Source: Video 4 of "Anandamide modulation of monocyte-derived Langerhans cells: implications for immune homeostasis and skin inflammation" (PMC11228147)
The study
The authors differentiate blood monocytes from healthy human donors into Langerhans-like cells (moLCs) over 5 days with GM-CSF, TNFα, TGF-β and IL-4, and test how anandamide affects their differentiation, maturation, cytokine secretion and ability to activate T cells.

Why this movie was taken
It belongs to the short-term intracellular calcium measurements. The moLCs were seeded in a chamber slide, loaded with the calcium indicator Fluo-4 (greyscale, brighter when calcium rises) and imaged on a widefield-type Olympus IX-81 microscope. The methods state one image per second for 5 min in total, with compounds added at around 1 min. There is one panel, with black side bars and no printed clock, label or scale bar. The movie has no caption; from the order of the figure panels the treatment is probably 10 µM anandamide together with the TLR3 agonist p(I:C) (20 µg/ml) and the TLR7/8 agonist CL075 (0.5 µg/ml), but this is not certain. The file's playback timing is not stated.

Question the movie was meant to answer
Does intracellular calcium change in moLCs after the compounds are added, and if so when and in which cells?

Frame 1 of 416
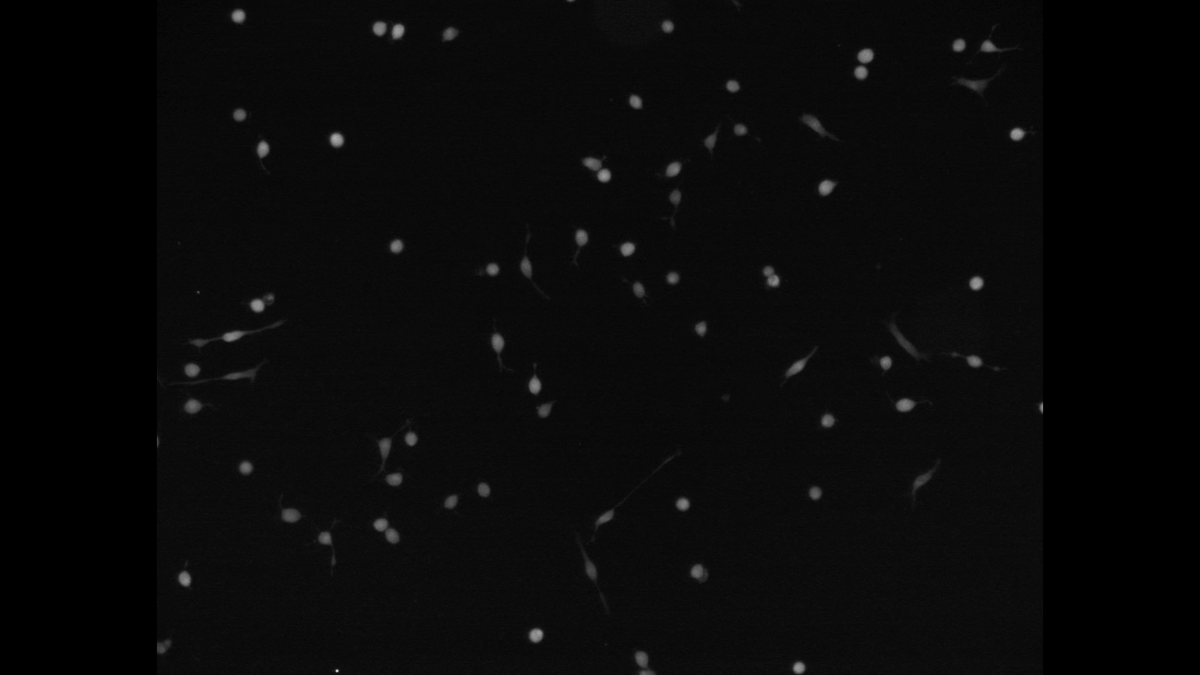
These are human monocyte-derived Langerhans-like cells, antigen-presenting cells that sample their surroundings and, once matured by danger signals, activate T cells. At rest, such cells keep cytosolic calcium near 100 nM by pumping it out across the plasma membrane and into the endoplasmic reticulum. Receptor activation can raise it within seconds, through IP3-triggered store release, store-operated entry or channels such as TRPV1. Anandamide could engage cannabinoid receptors or TRPV1; p(I:C) and CL075 act on endosomal TLRs, whose best-known outputs, NF-κB and interferon signalling, take minutes to hours. A fast rise after addition would therefore point more readily to anandamide, if that is indeed the treatment here, though a mechanical response to added fluid is also possible.

The population now appears to be at its pre-stimulus baseline: nearly all cells show modest Fluo-4 signal, and none stands out as strongly active. They are mostly separate and vary in shape, some compact and round, others spindle-like or extending one or two thin, occasionally branched processes, so adhesion and spreading differ between cells. Round cells look brighter than flattened ones, probably because widefield imaging sums dye through thicker bodies; Fluo-4 is not ratiometric, so each cell's later change must be judged against its own baseline.

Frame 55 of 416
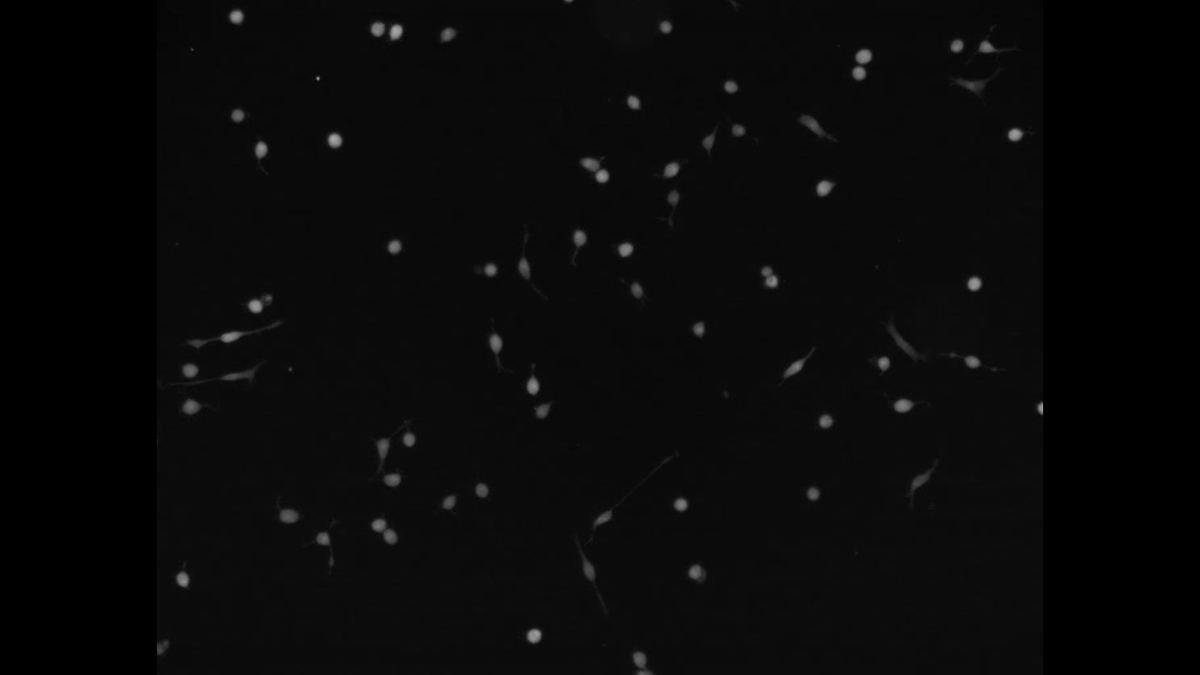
Most moLCs remain at resting calcium: the typical cell's Fluo-4 signal stays within about 1% of its start, so resting pump and leak fluxes appear balanced. Two cells depart slightly after about frame 40. One member of a closely apposed round pair edges up by about 8% while its partner stays level, and a spindle cell with two long processes brightens by about 11%. These could be the first small calcium rises, though a slight change of height or focus could add a few percent.

The abrupt event is detachment. At frame 35 three compact, round cells without visible processes vanish together, while long faint trails of moving bodies cross the field; spindle-shaped and branched cells keep their places. A sudden flow has most likely swept away weakly anchored cells. Lysis is less likely to remove three separate cells at one instant.

The flow probably marks the compound addition, because companion recordings of the study show a similar disturbance at nearly the same point. Neither the flow nor the first contact triggers a strong or shared calcium response, which argues against an immediate mechanical effect.

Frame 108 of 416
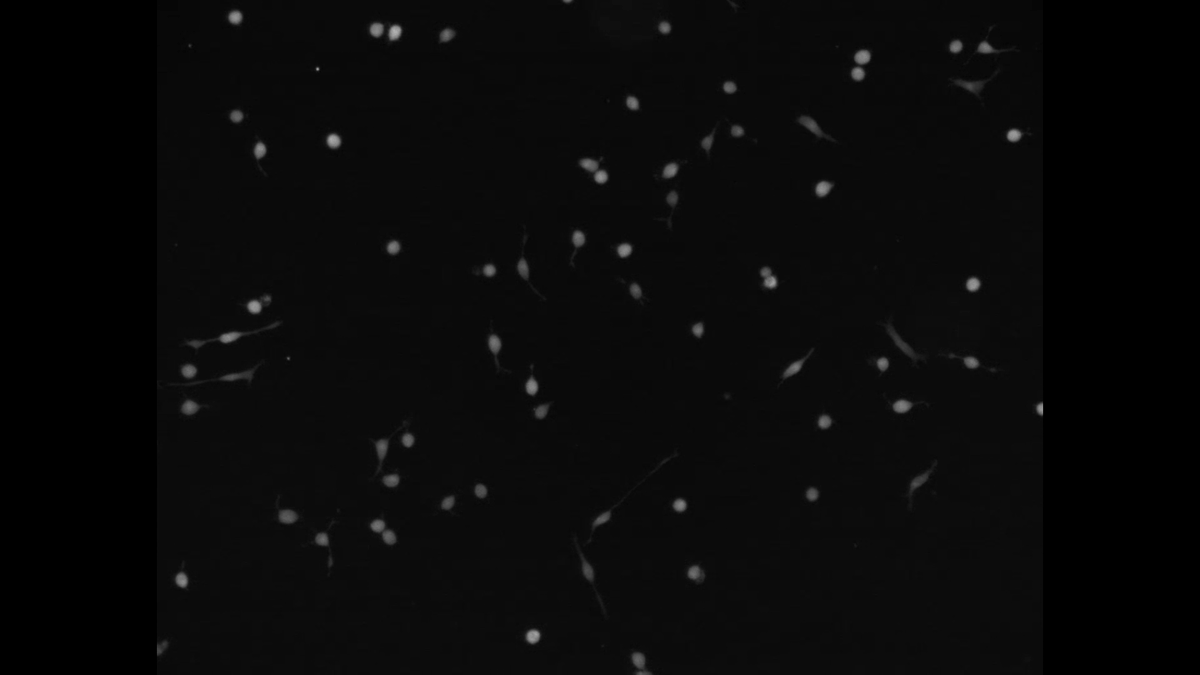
Most moLCs still hold resting calcium, with the typical cell only about 2% above its start, but a few begin to drift upward at different rates. The rising member of the closely apposed round pair reaches about 16% above its baseline while its partner stays within 4%, and a compact cell near the centre gains about 10%. The spindle cell that brightened after the flow returns to near baseline by about frame 80, which fits a small reversible calcium transient, although it is too weak to separate firmly from a change in focus.

In another touching pair, the lower cell looks patchy and its whole-body signal rises by about 17%, while its partner stays even. A modest calcium rise is possible, but a loosely attached cell turning could look the same.

No more cells detach, so the flow has settled. The movie contains only about 195 distinct images, each shown two or three times, so one frame is not one second; at one image per second this point would be roughly 35 seconds after the flow. Exposure so far gives slow, cell-specific drift rather than the shared, fast rise expected from widespread store release.

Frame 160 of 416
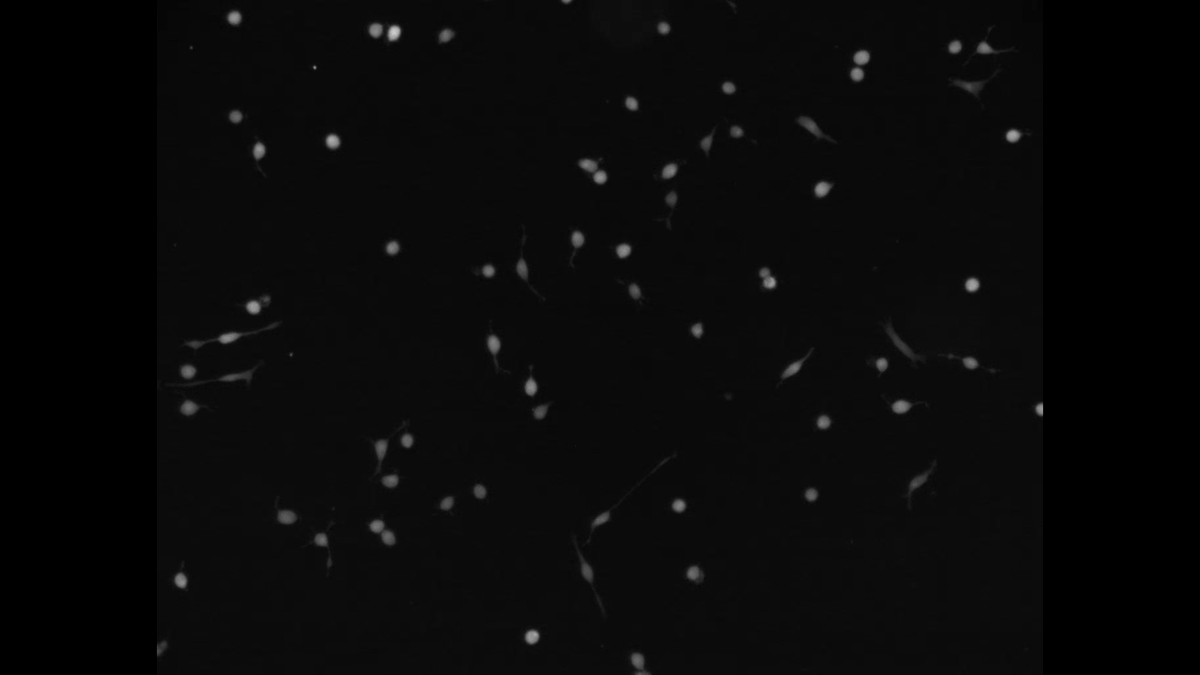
The first moLC is now clearly leaving resting calcium, while most cells stay within a few percent of baseline. The rising member of the closely apposed round pair climbs from about 16% to 35% above its start, and its partner stays near 4%. The slow ramp, with no spike or oscillation, looks like calcium entry gradually outpacing removal rather than a burst of IP3-driven store release. From about frame 150 an isolated round cell and a process-bearing cell start shallower rises, reaching about 8% and 12%.

The patchy cell of the other touching pair peaks at about 20% near frame 120 and then eases slightly without involving its partner, and the long-processed spindle cell rises again by about 17%. These could be small calcium rises, but cell turning or focus could contribute.

Cells keep their contacts and processes, so there is no sign of contraction. Opening of TRPV1 or store release throughout the population would usually have shown by now if the flow was the addition, so neither is strongly and generally engaged. TLR signalling could proceed without a calcium change that Fluo-4 would report.

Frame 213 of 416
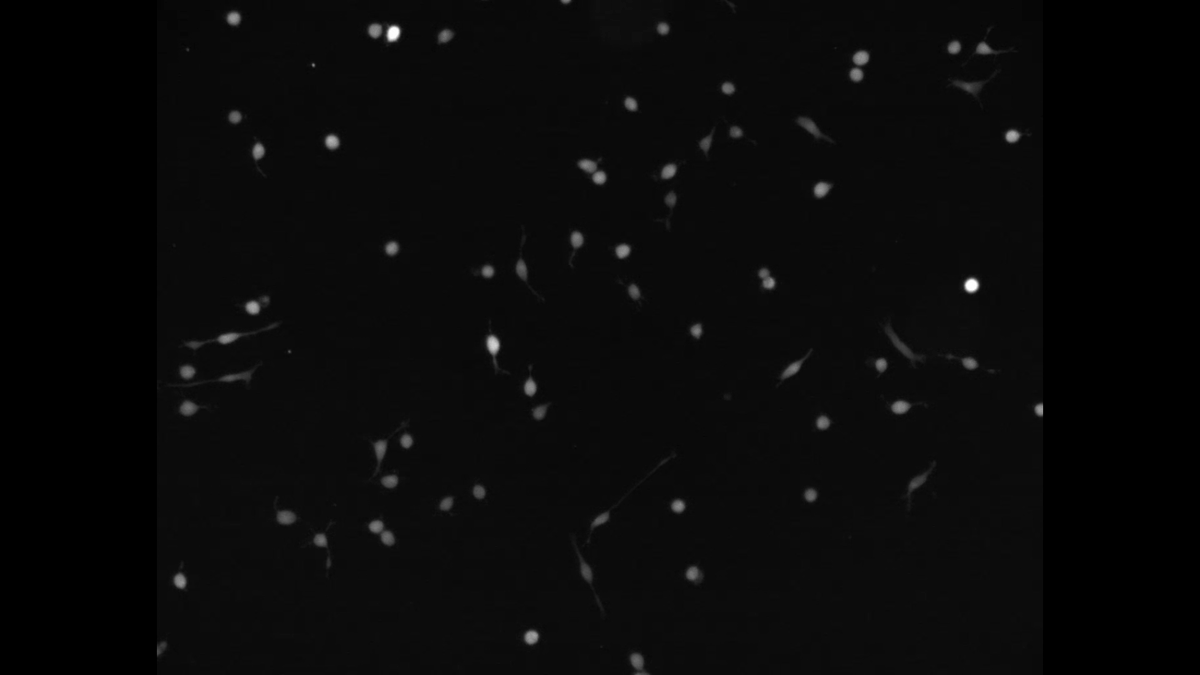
Three well-separated moLCs now raise calcium strongly while most stay near baseline. The pair cell that had been climbing goes from about 35% above its start to more than double. The isolated round cell, already about a quarter above baseline by frame 187, steepens after about 195 and reaches full brightness from 205. The process-bearing cell creeps up first and then steepens after about 204, nearly doubling by 213. None has yet fallen back.

Each cell shows a long shallow foot followed by an accelerating climb. This looks less like a brief IP3-driven spike than like calcium entry outpacing pumping, perhaps through TRPV1 or store-operated channels, with possible amplification once calcium is high. Membrane damage that lets calcium leak in could look similar, although the cells keep their outlines and dye so far. The pair cell's partner rises by only about 9%, close to the typical cell's 7%, so proximity alone does not spread the response.

Both round and process-bearing cells respond, so shape does not predict it. The delay suggests cell-specific thresholds or slow compound uptake, but spontaneous activity cannot be excluded without a vehicle control.

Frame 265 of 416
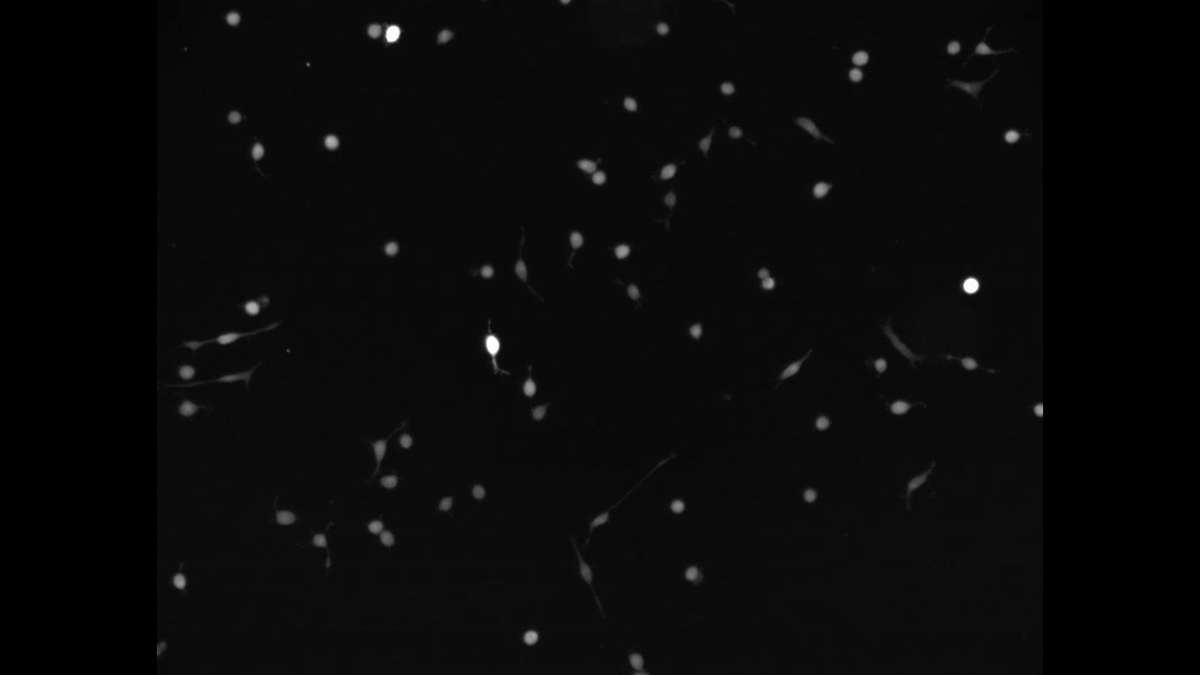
The three responding moLCs keep calcium far above baseline, but they no longer behave alike. In the process-bearing cell Fluo-4 peaks near frame 239, with the processes brightening along with the body, so calcium is raised throughout the cell. The processes, which are not clipped, then dim by about 13% by frame 265. The unclipped rim of the isolated round cell eases by a similar amount, while the pair cell goes on brightening until about 265. Pumps may be regaining some ground in the first two, or they may be losing or bleaching dye.

Elevation lasting this long still favours continuing entry or impaired extrusion, since finite stores would normally be cleared. Retained outlines and fine processes argue against gross rupture, not against a small leak.

A weaker group is emerging: a round cell beside a long spindle cell, a branched cell, a compact cell near the centre and the upper member of another touching pair have crept about 25 to 30% above their starts. The typical cell is up by about 10%. Partners of the rising cells do not follow, so there is no sign of spread through contact or a released signal such as ATP. Responsiveness appears graded, not confined to three cells.

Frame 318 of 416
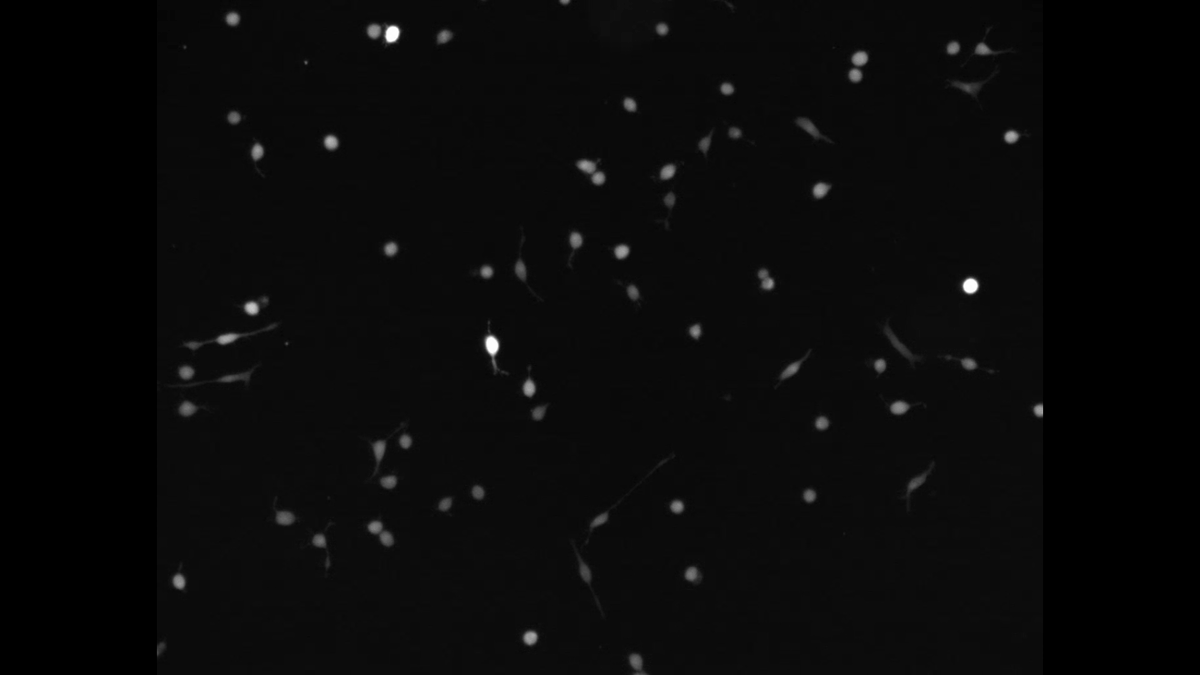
The three strong responders hold calcium well above baseline, while more moLCs climb slowly behind them. The upper member of a touching pair reaches about 47% above its start, the round cell beside the long spindle and the compact cell near the centre about 41%, and the spindle cell itself, nearly level before, begins to rise after about frame 290 and gains about 26%. About 14 of 65 cells are now more than 20% up, although the typical cell is up by only about 10% and several have not changed at all. The population therefore forms a gradient rather than a few "on" cells in a silent majority, and the unchanged cells argue against a uniform shift in illumination or camera gain.

In the process-bearing responder, the unclipped branches dim by a further 8% or so. Its plateau is therefore not perfectly steady: entry may be slightly outmatched by removal, or dye may be leaking or bleaching.

No responder blebs or retracts processes, which weakens gross membrane rupture, while a small leak or early injury remains possible. The partner touching the rising upper cell stays at its own baseline, so recruitment still looks cell by cell.

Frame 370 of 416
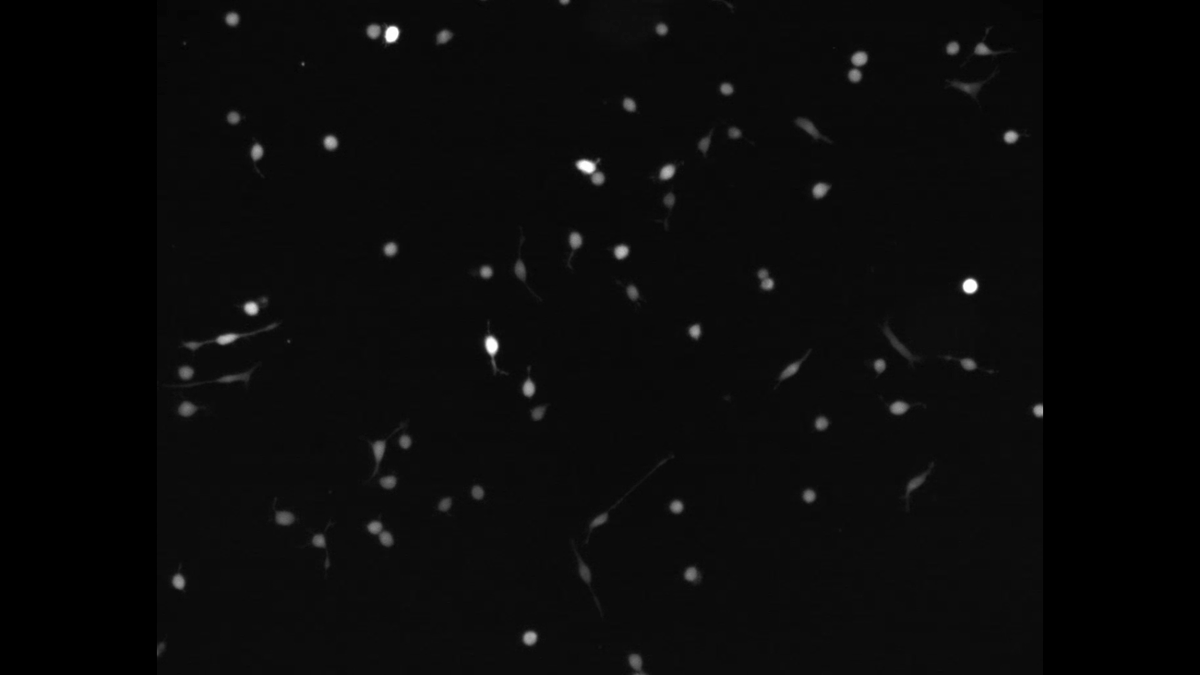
A fourth moLC now joins the strong responders. The upper, oval member of a touching pair enters this interval already about 47% above its start, accelerates after about frame 340, and is nearly threefold brighter by 370. This long foot followed by a steep climb resembles the earlier responders and suggests the same process developing later. The acceleration could reflect calcium-dependent amplification of entry or release, or pumps becoming overwhelmed.

Its touching partner stays within a few percent of baseline, and quiet cells lie between it and the earlier responders, so independent onset fits better than a spreading signal. Others are advancing along the same shallow foot: a nearby oval cell with fine processes and the compact cell near the centre are about 65 to 73% up, and the long spindle cell and its round neighbour about 50 to 58%. Some cells remain unchanged.

The first three stay high, but the unclipped processes of the process-bearing one dim by a further 15% or so, through partial clearance, dye loss or bleaching. Such scattered timing suits cell-specific thresholds, slow compound accumulation or progressive stress better than prompt, uniform receptor activation. Early membrane injury or spontaneous activity cannot be excluded.

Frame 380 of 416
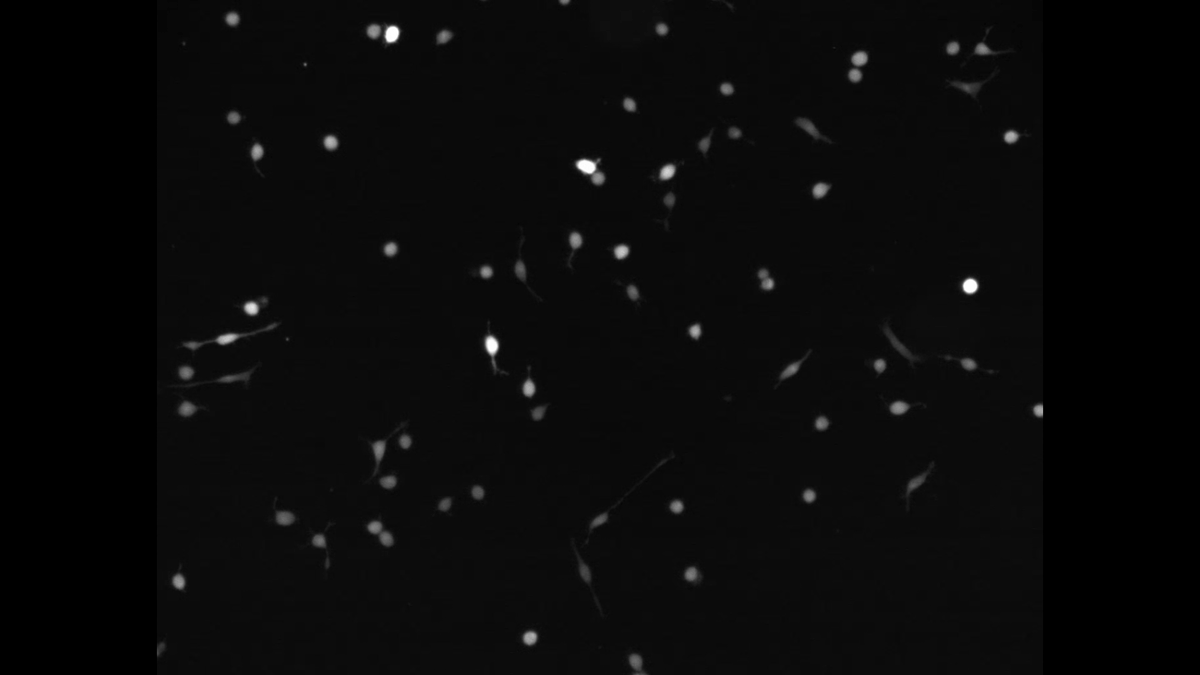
The fourth responder approaches a plateau: the upper cell of its touching pair is now about threefold above its start, and its saturated area is still widening, so calcium is probably continuing to rise, more slowly, behind the clipped body signal. Its short process remains lit. Its steep climb is therefore giving way to elevation like that of the first three cells, which supports a shared process of continuing entry or failing extrusion, though ten frames, about five distinct images, cannot exclude a later decline.

Its partner stays at baseline despite direct contact, and the three earlier responders remain high with outlines and processes intact.

The nearby oval cell with fine processes is a fifth responder in the making: it goes from about 65% to 94% above its start within these ten frames, the steepening that marked the earlier responses. The compact cell near the centre also climbs, from about 73% to 89%. Several others, including the long spindle cell and its round neighbour, sit about 50 to 60% up, while many cells remain within 15% of resting signal. Recruitment is thus still under way, one cell at a time.

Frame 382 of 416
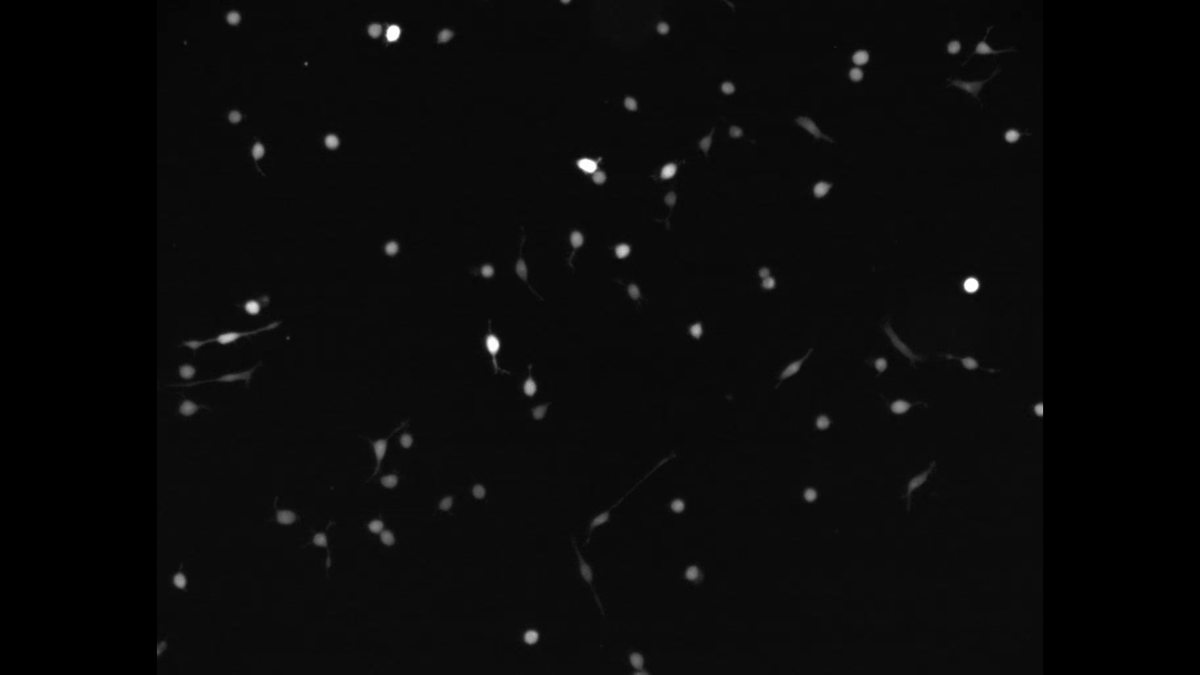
The moLCs do not visibly change calcium state over these two frames, which add only about one new image. The four strong responders keep high Fluo-4 signal, and the partner touching the fourth stays at baseline. The nearby oval cell, already about twice its starting signal, and the compact cell near the centre, about 90% up, each gain only a few percent, which is too little to judge from one step but continues their climb.

Every cell moves together by the same tiny amount, which is a shift of the chamber or stage rather than migration or contraction. No cell detaches, and no new responder appears with the shift, so there is no sign of an immediate mechanical calcium response to it. Two frames are too few to judge whether any plateau is declining, so the balance between continuing entry and impaired extrusion remains unresolved.

